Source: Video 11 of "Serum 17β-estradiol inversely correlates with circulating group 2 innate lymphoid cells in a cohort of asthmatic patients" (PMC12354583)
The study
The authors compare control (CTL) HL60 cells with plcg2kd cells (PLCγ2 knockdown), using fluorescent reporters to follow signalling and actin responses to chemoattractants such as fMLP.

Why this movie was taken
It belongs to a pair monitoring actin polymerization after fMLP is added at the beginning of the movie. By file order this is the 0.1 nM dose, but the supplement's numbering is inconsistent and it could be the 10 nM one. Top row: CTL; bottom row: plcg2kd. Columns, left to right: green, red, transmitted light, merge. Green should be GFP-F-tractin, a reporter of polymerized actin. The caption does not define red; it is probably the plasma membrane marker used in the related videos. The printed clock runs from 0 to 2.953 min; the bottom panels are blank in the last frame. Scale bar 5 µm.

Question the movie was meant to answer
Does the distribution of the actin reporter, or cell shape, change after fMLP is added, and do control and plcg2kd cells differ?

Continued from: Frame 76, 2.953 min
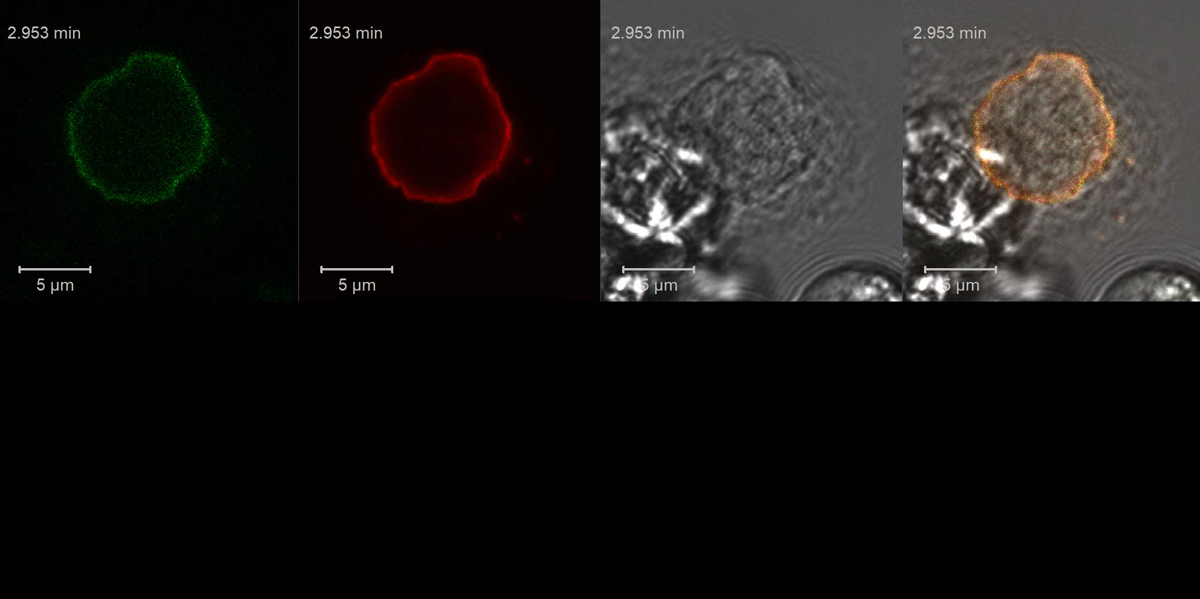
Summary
FMLP receptors signal through Gi. In neutrophils generally, this activates Rac and Arp2/3, while PLCγ2 turns PIP2 into calcium- and PKC-activating messengers. GFP-F-tractin reports the resulting actin filaments.

The control cell began with actin patches in small projections, which largely disappeared by 0.598 min, and with a refractile process on one shoulder, seen in transmitted light. That process entered the optical section as a knob by 0.947 min and became a blunt, lasting lobe. The lobe merged into a teardrop outline by 1.680 min, and its neck returned by 2.787 min. The F-tractin rim stayed thin, without a committed front. Brief folds and the surrounding fringe suggest a spread lamella outside focus.

The plcg2kd cell started elongated, with projections at both ends. Its cortical F-tractin roughly doubled within about 10 s, then returned to its starting level over much of the cortex by about 25 s. It extended ruffled sheets, then a long ribbon by 0.833 min on its own clock. At the other end, an actin- and membrane-rich patch gathered over a folded structure, and a ringed hollow came into view. Broad flank lobes appeared before its recording ended at 1.250 min.

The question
The movie answers partly. Both cells changed shape and redistributed F-tractin after fMLP. The control cell's changes were modest: lost patches (0.000 versus 0.598 min) and a lobe edge that reached about twice the rest of the cortex near 1.47 min, matched by the membrane marker. The plcg2kd cell's were larger: a transient cortical rise (0–0.4 min), ribbons, an internal patch and flank lobes (to 1.250 min). Actin remodelling therefore continues despite knockdown.

The movie cannot show that PLCγ2 loss caused the difference, or that fMLP triggered either response. It has one cell per condition, unequal starting shapes, no pre-stimulus frames, uncertain dose and no knockdown after 1.250 min. The control shows no early burst in this section. In the companion movie of the pair, a control cell did gain cortical F-tractin within about 20 s and later spread, so control cells can respond.

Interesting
The knockdown cell's early cortical rise has the timing of a chemoattractant burst. A stronger response would fit weaker calcium recruitment of the RasGAP CAPRI, whose knockdown causes excessive actin polymerization at saturating fMLP (PMC9630474). Confidence is low, because the membrane marker was partly saturated and thinned with F-tractin as the section changed. Volumetric F-tractin imaging with an unsaturated membrane marker, in many cells with PLCγ2 rescue, would test this.

The same cell showed F-tractin and membrane marker around a hollow. It could be a macropinocytic cup, built in other cells around Ras and PIP3 patches (PMC5813501), or an existing fold entering focus. Confidence is low to moderate. Dextran uptake, z-stacks and PIP3 sensors would separate these.

The control lobe held a granule-free cap from about 1.47 min to about 2 min, lined but not filled by F-tractin, hinting at a bleb-like protrusion. Confidence is low, because a vacuole is possible and the lobe's origin lay outside the section. Three-dimensional imaging from before fMLP, with myosin II or Arp2/3 inhibition, would separate the mechanisms.

The control body section grew by about a fifth in area, from about 8.4 to 9.4 µm wide, while its early projections mostly disappeared. Folded membrane may have unfolded to supply surface as the cell spread. The widening is clear, but a focus shift could mimic it. Volumetric imaging and membrane-tension measurements would test this.

